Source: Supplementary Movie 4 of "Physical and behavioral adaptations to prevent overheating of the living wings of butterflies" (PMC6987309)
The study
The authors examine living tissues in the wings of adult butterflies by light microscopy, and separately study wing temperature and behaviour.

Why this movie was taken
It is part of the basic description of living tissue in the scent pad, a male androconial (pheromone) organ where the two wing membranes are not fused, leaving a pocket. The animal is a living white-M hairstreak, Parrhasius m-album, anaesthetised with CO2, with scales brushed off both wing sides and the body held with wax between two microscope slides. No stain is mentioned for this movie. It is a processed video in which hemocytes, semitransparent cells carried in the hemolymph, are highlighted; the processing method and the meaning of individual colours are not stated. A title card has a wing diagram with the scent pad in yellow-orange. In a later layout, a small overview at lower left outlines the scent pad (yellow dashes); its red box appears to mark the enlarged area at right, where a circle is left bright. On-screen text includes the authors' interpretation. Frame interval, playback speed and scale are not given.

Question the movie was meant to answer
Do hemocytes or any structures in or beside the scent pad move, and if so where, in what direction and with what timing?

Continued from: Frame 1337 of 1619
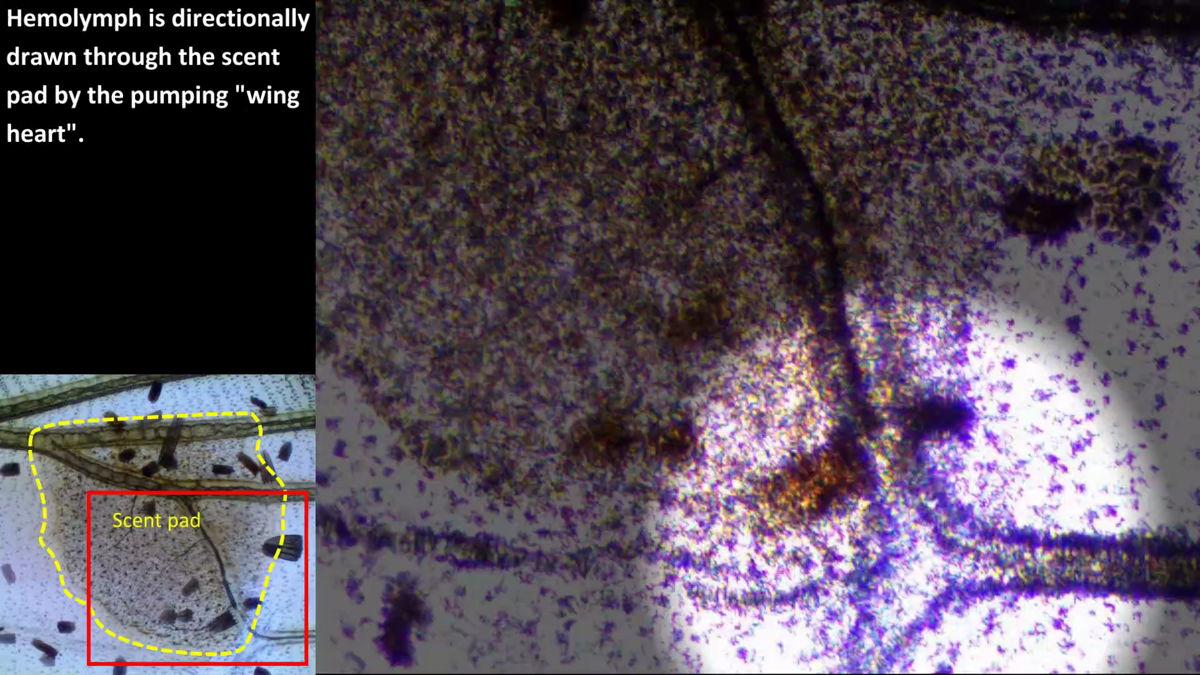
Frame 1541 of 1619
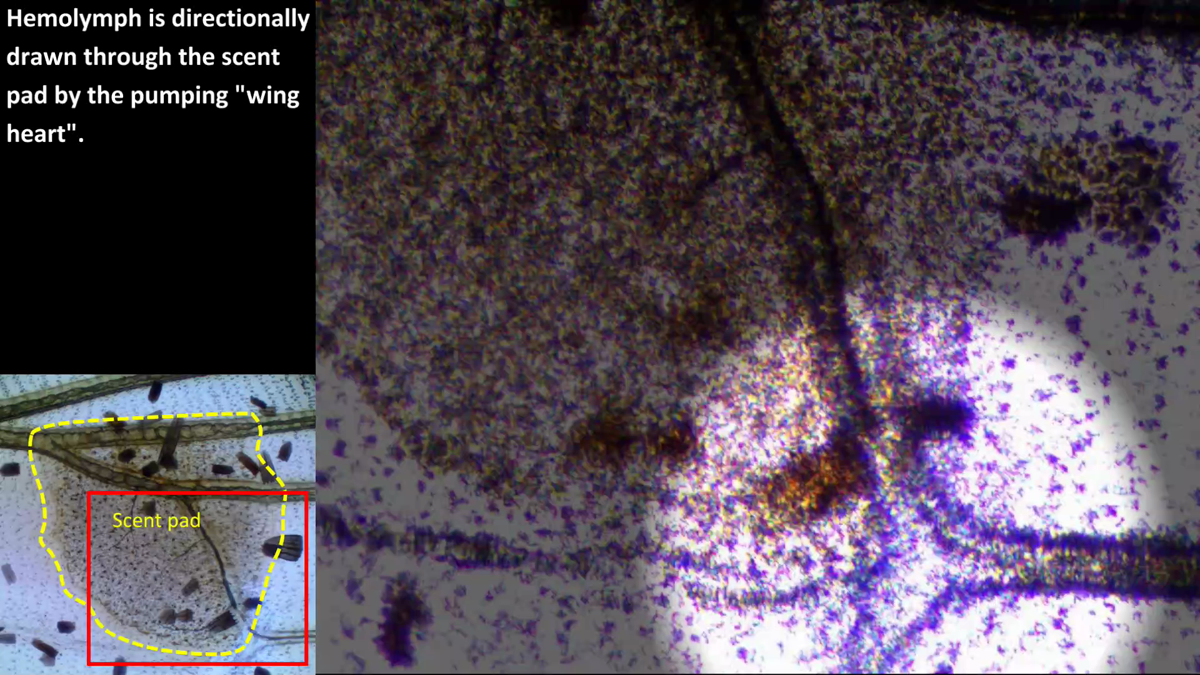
The scent pad's wing heart beats. Tissue across the junction of the branch and the adjoining vein is drawn inward from both sides, then relaxes outward, about every 22–23 frames, with about nine beats here at nearly constant intervals. The inward phase is the quicker, roughly two-fifths of the cycle, as in a twitch followed by slower recoil. The excursion is tiny, about one or two pixels, so it is easily missed between widely spaced views.

The beat is local. It is strongest over the junction and the pale channel beside the end of the branch, weakens a short way along the outgoing vein and the vein along the pad's rear margin, and is absent from the pad's interior and the membrane beyond. A muscle-bearing membrane inside the junction could produce this, because the surrounding vein walls keep their overall outline. A pressure pulse arriving from the thorax would be expected to move the connected veins more evenly.

The period matches that of the corner in the earlier view, where hemocytes moved in step with it. Hemocytes are not marked here, and no valve can be made out, so suction remains the authors' explanation, now with a real pump in the right place.

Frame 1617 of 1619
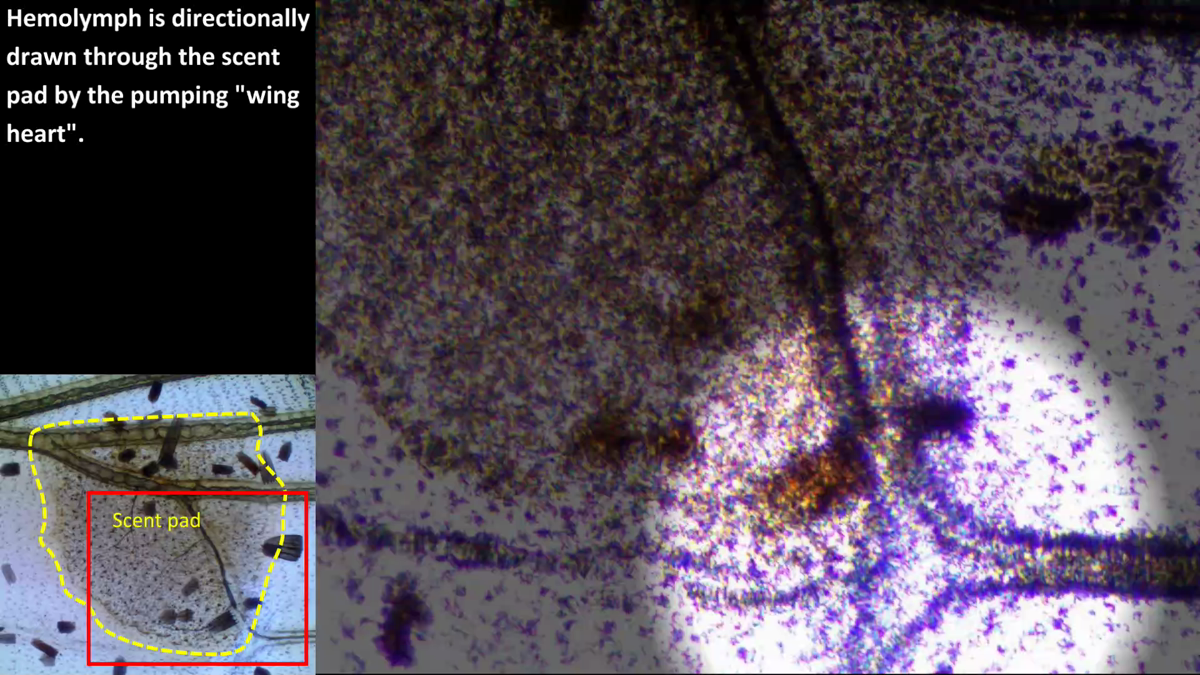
The wing heart is still beating as the movie ends, with three or four more inward twitches of the junction at about the same 22-frame rhythm. Its steadiness through the clip, in an anaesthetised animal whose wing is held still, fits an organ with its own pacemaker; other authors describe the scent pad's wing heart as beating endogenously (PMC8113907), though nothing here isolates it from the body's nerves or heart.

Taken together, the sequences support one-way flow through the unfused pocket: hemocytes enter from beside the thick vein, move rearward, converge on this beating corner, and at least one runs out along the adjoining vein. In the second sequence, their movement strengthens with the corner's inward phase. A pump at the outlet would explain the convergence, the pulses and the exit.

Whether it works by suction remains unproven. A pump that draws fluid as it expands should move pad hemocytes most during relaxation, yet they moved most when the tissue was drawn inward; that could mean the visible inward motion is not emptying of the chamber, or that a lag exists between the two. Tracking hemocytes through the junction, and finding a valve there, would settle it.

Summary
The scent pad is a living, open pocket in the male's wing. Because its membranes are unfused, hemolymph can spread outside the veins and probably supplies the pheromone-associated cells. In the front view (about frames 133–705), hemocytes were scattered between the thick vein and its branch, in the wedge between the main veins, and across the thick vein itself. They moved rearward and distally, roughly alongside the branch. Some ran outward along the distal thick vein, and one was followed out of that vein to the branch's distal side (454–484).

In the rear view (about 737–1305), cells on both sides of the branch converged on the rear distal corner, some curving along the rear margin. One appeared in the adjoining vein and ran outward, away from the pad (1045–1070). The corner tissue pulsed about every 22–23 frames, and hemocyte movement rose and fell with it.

The last view (about 1337–1617) singles out this corner as a "wing heart". It beats about twelve times at that same rhythm, drawn quickly inward from both sides and relaxing more slowly, while the pad interior and distant membrane stay still. Blackouts between views were edits, so they need not be continuous in time.

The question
The movie answers most of it. Hemocytes move one way: rearward from the thick vein, then to the rear distal corner, with one seen leaving along the adjoining vein. No sustained reversal appeared, although a slow one could outlast the clips. A structure beside the pad also moves: the junction at that corner beats, by only one or two pixels.

Timing is known in frames, about 22–23 per beat. In the rear view, hemocyte movement was about a third greater when the junction was drawn inward than when it was relaxed. Without a frame interval this gives no rate; the authors' supplement states a few dozen beats per minute, with flow also switching between fast and slow about once a minute, which these clips are not shown to capture. Suction itself was not demonstrated, because only one marked cell showed an exit and no valve was seen.

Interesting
Hemocytes reuse lanes: beside the branch, and along the rear margin. The scent pad is described elsewhere as holding an elaborate network of hemolymph channels (PMC8113907), which could direct flow to particular secretory cells. I am confident of the lanes but not of their cause. Sectioning a pad after tracking its hemocytes would test this.

Hemocyte movement peaks while the junction is drawn inward, not while it relaxes. I am fairly sure of the shared rhythm and less sure of what inward means, since the depth of the chamber is unseen. If the inward motion is a membrane pulled away from the pad, it could be the filling stroke. Focusing through the beating chamber at high speed would show when its volume grows.

The thick vein looks like an inlet at the root of the branch and perhaps also farther proximally, where cells overlie it. My confidence is moderate, as depth is unknown. Injected fluorescent beads followed through the vein would show the route. Locally cooling or damaging the corner, while watching whether the pulses and the net flow stop, would separate a local pump from thoracic pressure.

